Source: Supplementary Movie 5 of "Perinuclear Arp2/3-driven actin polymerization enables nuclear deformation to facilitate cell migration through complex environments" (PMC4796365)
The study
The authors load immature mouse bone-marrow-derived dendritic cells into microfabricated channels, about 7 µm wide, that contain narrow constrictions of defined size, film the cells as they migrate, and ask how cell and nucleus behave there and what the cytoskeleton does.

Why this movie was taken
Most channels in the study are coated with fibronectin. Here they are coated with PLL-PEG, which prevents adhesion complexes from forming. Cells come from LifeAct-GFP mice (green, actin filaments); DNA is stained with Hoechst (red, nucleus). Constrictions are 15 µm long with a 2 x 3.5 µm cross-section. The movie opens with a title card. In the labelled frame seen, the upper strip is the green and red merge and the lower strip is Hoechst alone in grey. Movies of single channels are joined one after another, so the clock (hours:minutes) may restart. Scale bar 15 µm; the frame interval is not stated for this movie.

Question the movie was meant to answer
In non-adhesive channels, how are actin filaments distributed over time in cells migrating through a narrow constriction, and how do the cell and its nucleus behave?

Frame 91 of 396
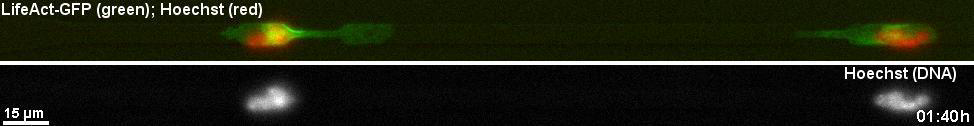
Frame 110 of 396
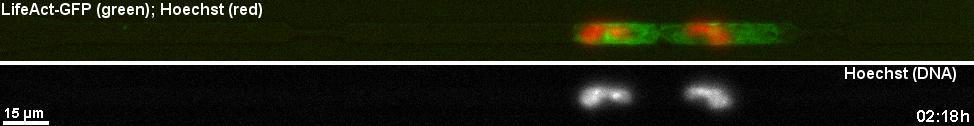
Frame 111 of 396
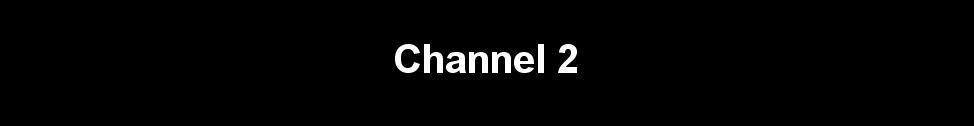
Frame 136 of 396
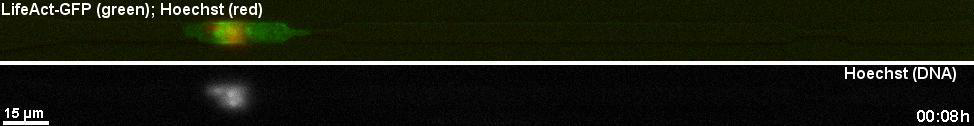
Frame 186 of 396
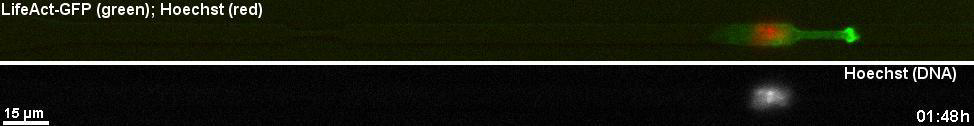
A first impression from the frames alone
The state of the front bulb beyond the exit may predict whether the nucleus goes through or backs out. Seen: in the two aborted entries the front beyond the neck is a rounded, actin-rimmed bulb (channel 2 at 01:38; channel 3 at 00:48), and the nucleus later withdraws. In passages that succeed, the front is often broad and diffuse (channel 1 at 00:10, channel 3 leader at 00:48, channel 5 at 00:12). In channel 1 the near cell's front shrinks to an actin-rich bulb while its nucleus waits, and the nucleus is threaded only after the front extends again (earlier notes). Inference: without adhesions, a front that rounds up under cortical tension stops pulling or giving volume to the nucleus, so fate is set at the front as well as at the nucleus. At 01:24 the returning channel 3 cell's front is again retracting into a rimmed bulb; this predicts a failed passage, but the recording ends there. There are very few events, and bulb shape could be a result of stalling.

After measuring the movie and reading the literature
Front bulb shape does not foretell nuclear passage
Immune cells squeezing through a narrow gap can show a compact, actin-rimmed front while the nucleus is held up, but in five such attempts with a known end the nucleus went through three times and backed out twice, so that shape alone does not tell which will happen.

When a dendritic cell threads its front through a narrow channel, the front re-expands beyond the exit before the nucleus follows. The first reader proposed that a rounded, actin-rimmed front foretells that the nucleus backs out, and a broad, dim one that it passes. Two decisive tests, a large set compared at equal stall time and a local change of front tension, cannot be run from these movies.

The description of failures holds. In 2 of 2 withdrawals of a threaded nucleus the front was compact and rimmed, about 15 um long with the apex 1.3 to 1.6 times brighter than the centre. In channel 1 a front shrank from 20 to 8.5 um, brightened threefold and regrew before its nucleus passed.

The prediction does not hold. With the nucleus threaded, a compact, bright-tipped front appeared in 3 of 10 passes and 2 of 2 failures, so 3 of 5 resolved cases passed. All three belong to the two cells that also failed. In channel 4 a bright bulb under 6 um came one frame before nuclear entry. The failing channel 2 front was long and dim twice, up to 24 um.

Some numbers favour the first reader. Seven of 10 passes never met that criterion; passing fronts averaged 23 um against 16 um; within both cells the failing front was shorter, by 0.6 and 2.8 um; short fronts lasted longer in failures. Three front-only retreats in channel 4 also had short bright fronts. With two failures, a weak link through persistence of the short front remains possible, confounded by stall time.

Front collapse does not come first: in 2 of 2 it falls in the same 2-min step as nuclear withdrawal or rear growth. In channel 3 the rear lengthened about 4 min earlier; in channel 2 it was simultaneous; a channel 1 cell grew its rear and still passed. Rear-led reversal is therefore only a lead, and no mechanism was tested.

Other movies, by eye: Movie 9 has compact fronts in cells that pass and one that retreats; Movie 10 controls pass with bright tips; Movie 4's narrowest constriction shows rimmed or bright fronts for tens of minutes before retreat.

In the source paper, Supplementary Fig. 7A, from this PEG experiment, pictures a passing cell with a rimmed front, possibly the same event as channel 2; Fig. 4b pictures a non-passing one. The text argues against pulling by the front. Three searches found no front-shape predictor. I judge the shape predictor not real: these look like ordinary extension and retraction cycles.

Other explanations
1. Front rounding stops pulling or volume supply and sets fate (first reader). About 10%. For: 2 of 2 withdrawals and 3 of 3 front-only retreats had short bright fronts; only 3 of 10 passes did by the same threaded-nucleus criterion; the channel 1 nucleus advances only after re-extension. Against: 3 of 5 resolved compact fronts passed; collapse coincides with withdrawal in 2 of 2; source RICM shows the front scarcely touching the bottom wall and the authors argue against pulling. Causal test cannot be run.

2. Withdrawal is a whole-cell polarity reversal with the old rear re-expanding. It explains the retreat, not the bulb, so it can coexist with the best explanation; about 40% as the account of withdrawals. For: rear re-expansion accompanies 2 of 2; it precedes front collapse in 1 of 2 (channel 3: rear 7.5, 11.4, 12.7 um, f257-259, front 15.7, 14.7, 14.7) and is simultaneous in 1 of 2 (channel 2 f185). Against: channel 1 near cell grew its rear 19.6 to 29.0 um (f93-95) and still passed; that nucleus was barely engaged.

3. Fate depends on perinuclear actin, as the paper reports (Fig. 4a-c). About 30% as main cause of failure here. Not measured by me; against a plain version, 2 of 2 failing cells had bright neck actin by eye.

4. Display artefact or focus change. Below 5%: lengths change repeatedly in mostly unsaturated pixels in separate channels.

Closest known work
PMC4796365 (opened, source) is the nearest paper and the only one opened: same cells and assay; rimmed or bright fronts in passing and non-passing cells are pictured and fate is tied to perinuclear actin. Left as new: only the count that 3 of 5 resolved compact fronts passed, a negative result.
Seen as search abstracts only, not opened, so leads and not tests: PMC11338266 (cancer cell nuclei in hydrogel channels, pulling and pushing forces), PMC9576788 (front/rear volume regulation in confined migration), PMC7153896 (cells repolarising at lane ends).
Three searches returned no paper using front-bulb shape to predict passage; not an exhaustive search.

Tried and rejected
Rim-to-centre ratio by distance transform: unstable in small bulbs and biased by blur; replaced by apex ratio, length and images. Apex ratio is itself noisy (channel 2 failing cell, f183: 0.57 although a rim is visible in neighbouring frames). Averages over matched frames: go in the first reader's direction, but only 2 failures and confounded by stall time; reported as evidence against my reading. Nuclear-tip values contaminated by clock text discarded. First summary script failed, rerun in a check. Other movies judged by eye only because scale and overlays differ.

